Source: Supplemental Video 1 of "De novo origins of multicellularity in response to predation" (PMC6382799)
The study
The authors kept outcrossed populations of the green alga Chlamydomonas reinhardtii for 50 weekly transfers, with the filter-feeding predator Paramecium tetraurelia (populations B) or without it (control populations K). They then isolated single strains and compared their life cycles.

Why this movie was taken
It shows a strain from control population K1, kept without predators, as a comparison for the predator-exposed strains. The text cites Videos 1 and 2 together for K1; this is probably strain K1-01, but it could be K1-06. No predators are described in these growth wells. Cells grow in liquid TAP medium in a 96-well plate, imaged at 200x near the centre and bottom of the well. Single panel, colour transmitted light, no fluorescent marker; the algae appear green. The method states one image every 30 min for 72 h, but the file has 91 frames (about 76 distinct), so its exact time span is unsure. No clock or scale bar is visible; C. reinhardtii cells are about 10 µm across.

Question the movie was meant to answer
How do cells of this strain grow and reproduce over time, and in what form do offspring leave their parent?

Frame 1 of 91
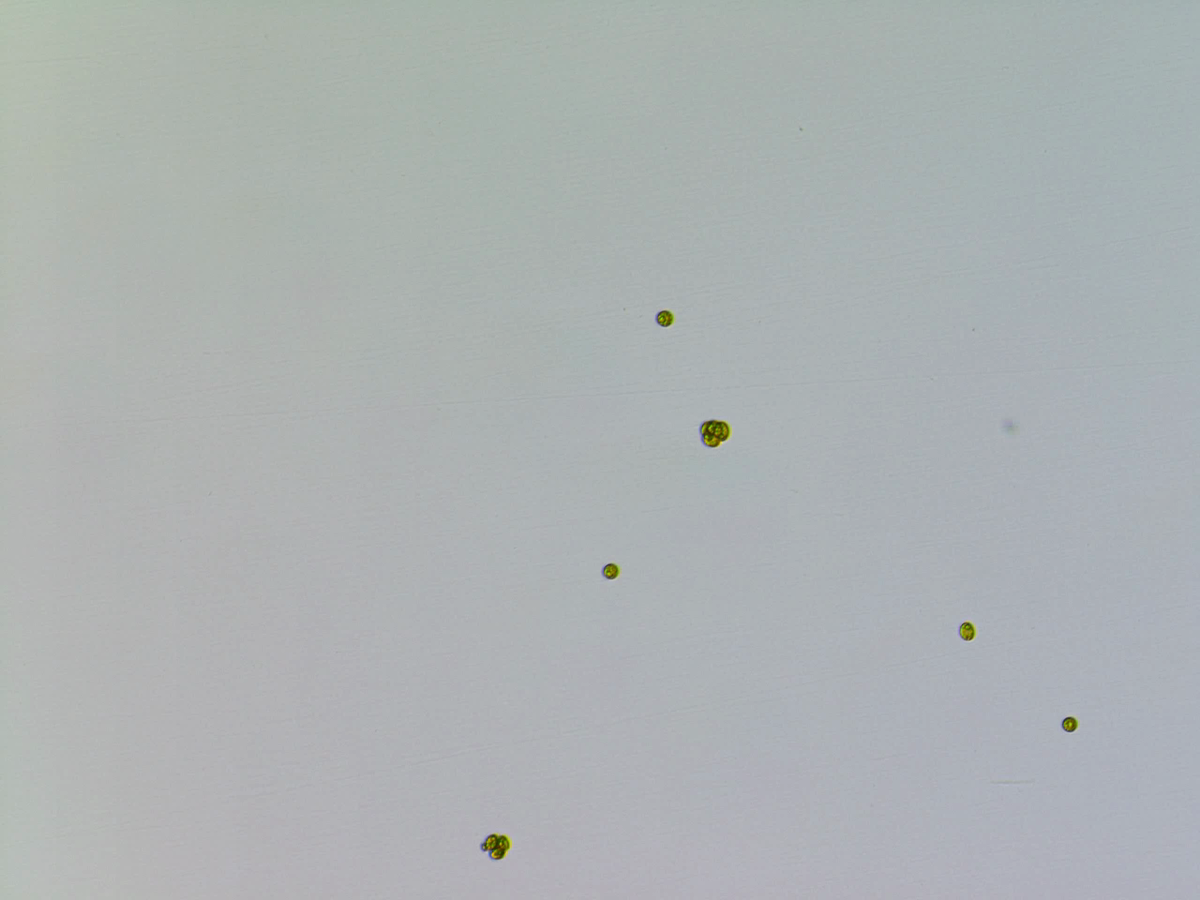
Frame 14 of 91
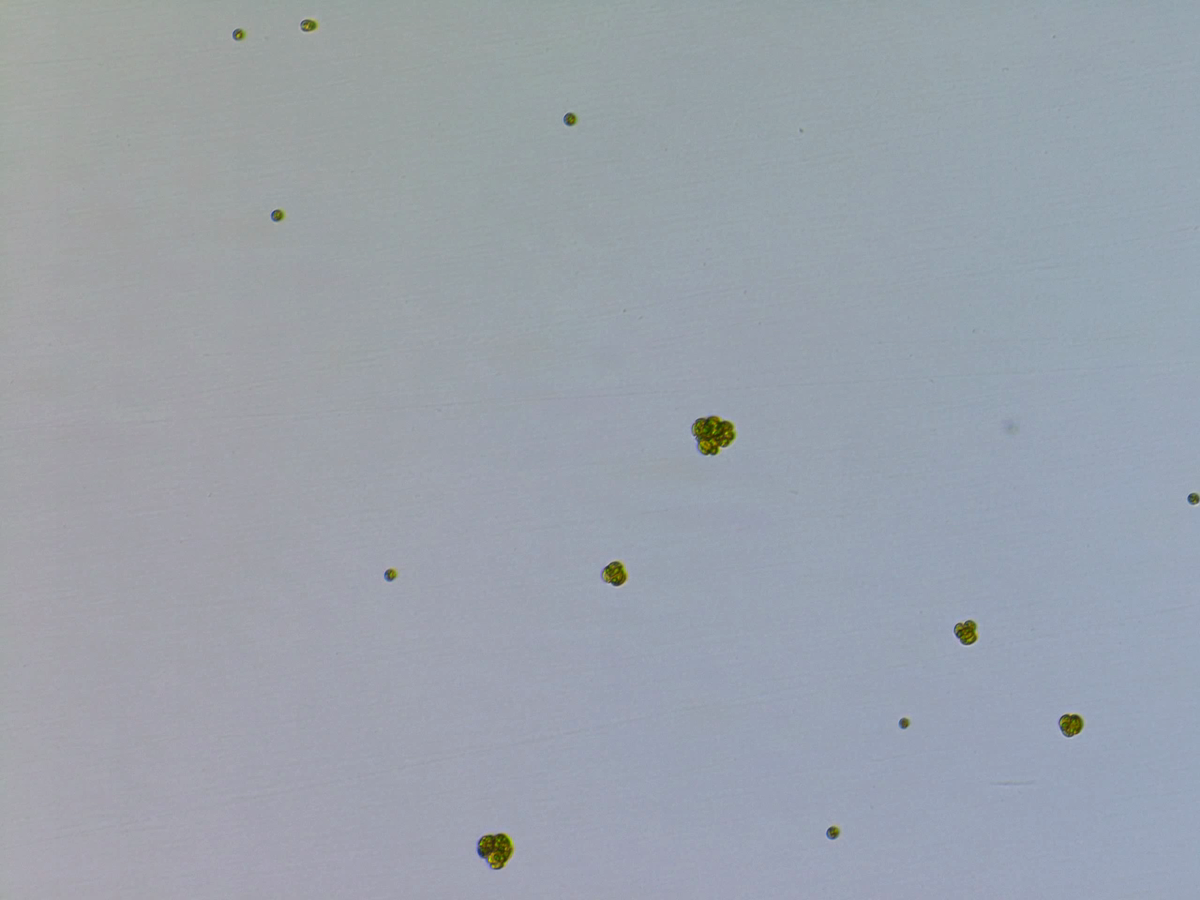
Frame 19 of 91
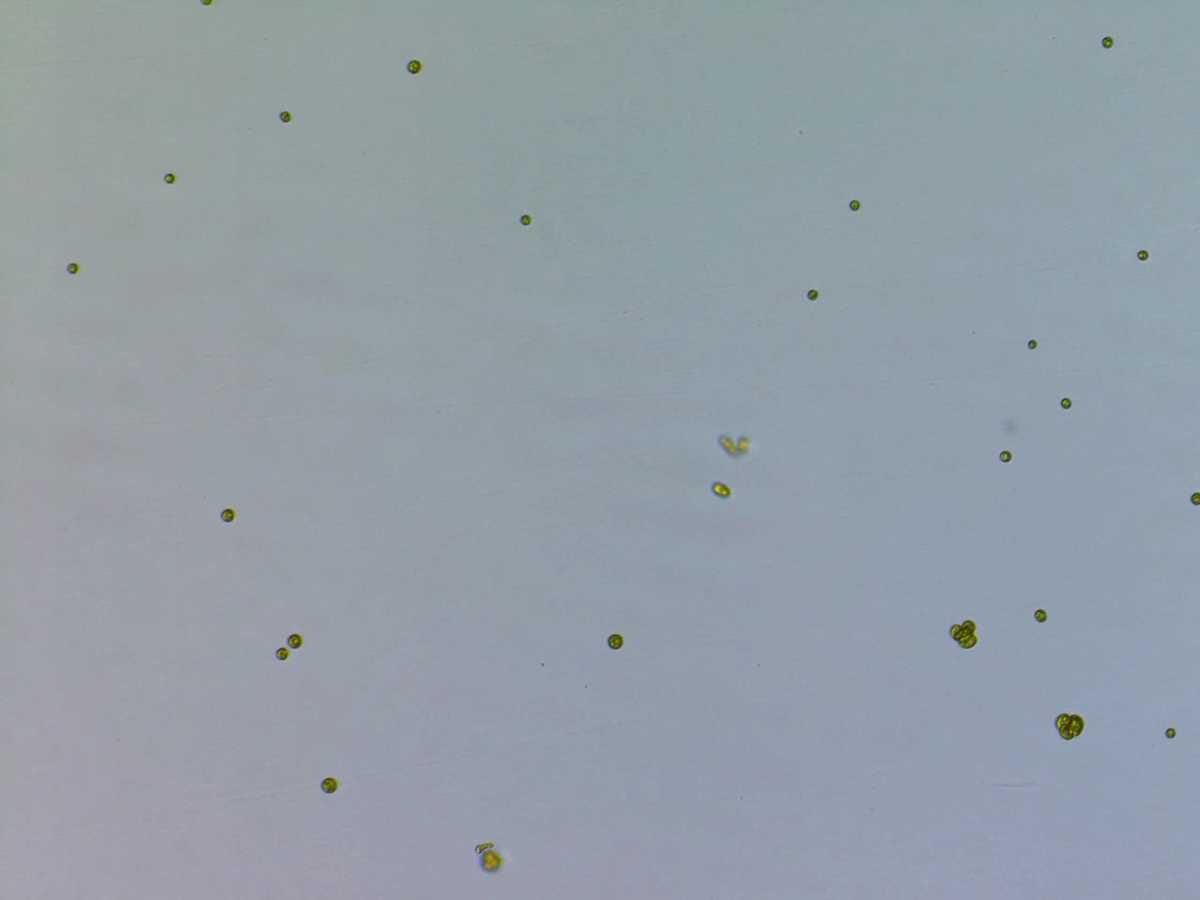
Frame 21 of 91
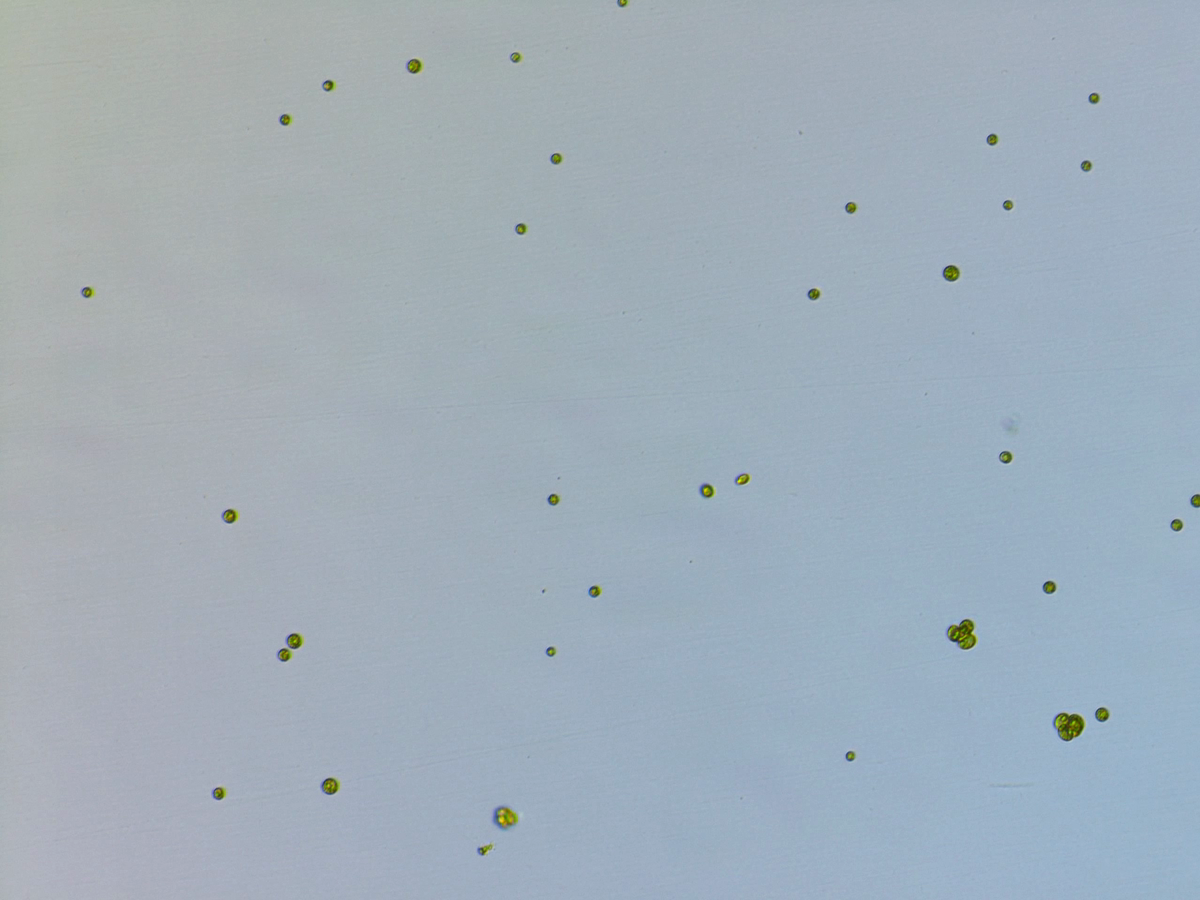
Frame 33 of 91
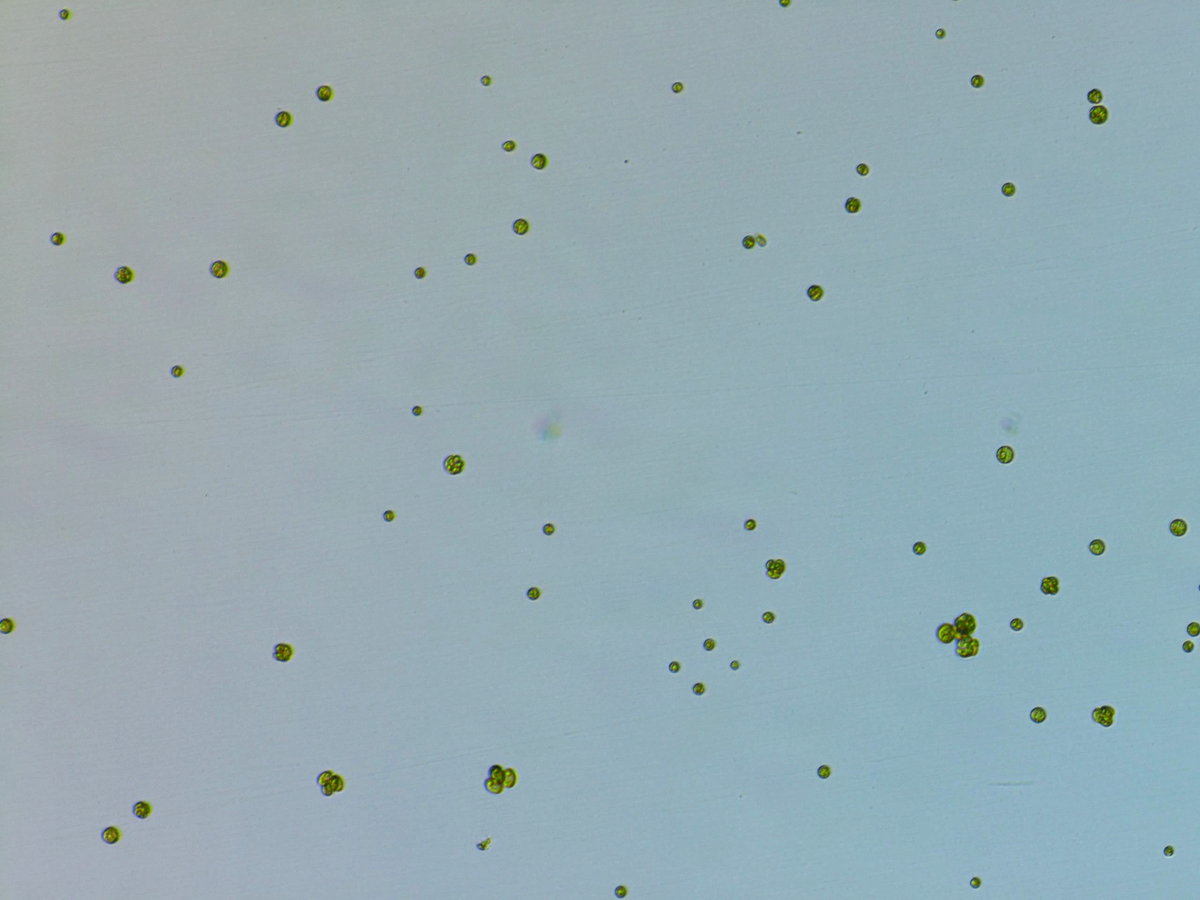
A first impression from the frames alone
Separation delay shortens from the founding broods to later broods. Seen: quartets cleft at about frames 6-10 are still together more than ten frames later (lower-right group to about 29, trio to about 37). Settled mothers at frames 49-55 vanish about one frame after their outline becomes lobed. Inference: hatching ability may recover after inoculation, or secreted hatching protease may accumulate in the well as density rises, so that separation becomes a density-dependent public good. Few founders were seen, and later release was not captured directly.

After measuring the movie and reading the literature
First broods in the well separate late
In one well of a unicellular control strain of Chlamydomonas, the broods of all four single founder cells stayed together for about 7 to 20 frames after dividing, against a median of 2 frames for 57 mothers that settled later; the cause is untested, but two slow broods lasted while neighbours left quickly, which argues against one well-wide switch.

The tests that would settle the cause (cilia, wall, conditioned medium, density series, replicate wells) cannot be run on these movies, and the effect is absent in Video 4. What stands is an observation in one well.

Chlamydomonas divides inside its mother's wall; daughters leave once they have cilia and the wall is digested. The first reader proposed that this is slow in the first broods and quick later. The pixels agree. The four single founders become lobed at frames 6-10, and their broods stay together for about 7, 12, at least 17 and about 20 frames, growing in place. Of 57 measurable mothers that settled later, 52 go within 0-3 frames of lobing, median 2, and the mean falls from 3.3 to 1.6 frames during the movie, not explained by mother size. One founder overlaps the later range, whose longest delay is 11. Contrary to the first reader, later release is seen directly, as loose cells at frames 38, 47 and 53, and no large stuck groups remain at 49-55.

The proposed cause, enzyme gathering in the medium, is only partly supported. If it freed everyone, slow broods should vanish together. Two do not. One later-settled mother holds its brood from about 22-24 to 33, while two others in the same field lobe and leave by 29 and 31. A remnant of a founding cluster holds to 45 among neighbours that take about two frames. All three long-held groups break up after their cells' next division. I infer a temporary palmelloid-like state of the brood, at about even odds. Three things count against it: the slow later settler was not a founder, the gradual later trend suits a well-wide change, and some daughters visibly round apart before leaving, so failure to swim may matter as much as the wall. The field was aimed at cells on the bottom, so founders may be a biased sample.

Elsewhere, Video 3 shows it in part, Video 4 does not, Video 2 has only one early case, and Video 5 is a matrix-forming strain.

The paper reports propagule size and not release delay (Figs 2-4). The nearest paper opened already suggests help from neighbours' secreted enzyme, in a flagellar mutant. What remains new is small: brood-by-brood delays, 4 founders against 57 later mothers, in an unmutated strain.

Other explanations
1. Secreted hatching enzyme builds up with density (first reader). For: delay falls as objects per frame rise from 6 to over 100, including the significant trend among 57 later mothers. Against: two slow broods among fast ones; short founder delays in Video 4 at similarly low counts (different strain). Local differences could hide it. About 0.2 as main cause; not excluded as a contributor.
2. Sampling: the field was set on bottom-lying cells, so founders over-represent slow or non-swimming ones, with no population change. For: Methods; many swimmers enter from 13-14, so unseen founders may have released normally. Against: the later mothers also shorten. About 0.25; overlaps the best explanation.
3. Division number or mother size. Against: partial correlation with time -0.40 after size; founders grow for many frames after lobing. Delay does correlate weakly negatively with size (partial -0.25). About 0.05.
4. Linking, crowding or repeated-frame artefact: rejected for founders, which were followed by eye in every frame.

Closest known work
PMC5607191 (passages read), nearest: a flagellar mutant keeps unhatched clumps, and the authors suggest later hatching through mechanical bursting or sporangin vesicles 'secreted by neighbouring cells'. Same: delayed hatching relieved later in culture; the shared-enzyme idea is already printed. Differs: mutant in bulk culture; the control lacked persistent sporangia.
PMC11638089 (commentary, opened): slower hatching in a kinase mutant produces palmelloids; same phenotype, genetic cause.
PMC6382799 (source, opened): defines palmelloids as daughters failing to leave the mother wall.
PMC9470844, PMC10179368, PMC6912462 (search results only): stress-induced palmelloids.
Left as new: a brood-by-brood delay in one well of an unmutated unicellular strain, 4 founders against 57 later mothers. Six searches found no such measurement.

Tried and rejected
Repeated-frame test: none evident in 1-60. Internal texture and solidity as cleavage markers: uninformative, so outline lobing was used. Mother size as cause of the later trend: not supported. Missed late groups: none over 450 px at 49, 52, 55; larger objects from 58 on, where viewed (60, 63), are mostly touching cells. Automatic measurement in Videos 2-5: tracks too few or merged, so read by eye. Literature search for secreted autolysin after inoculation: only bacterial papers.

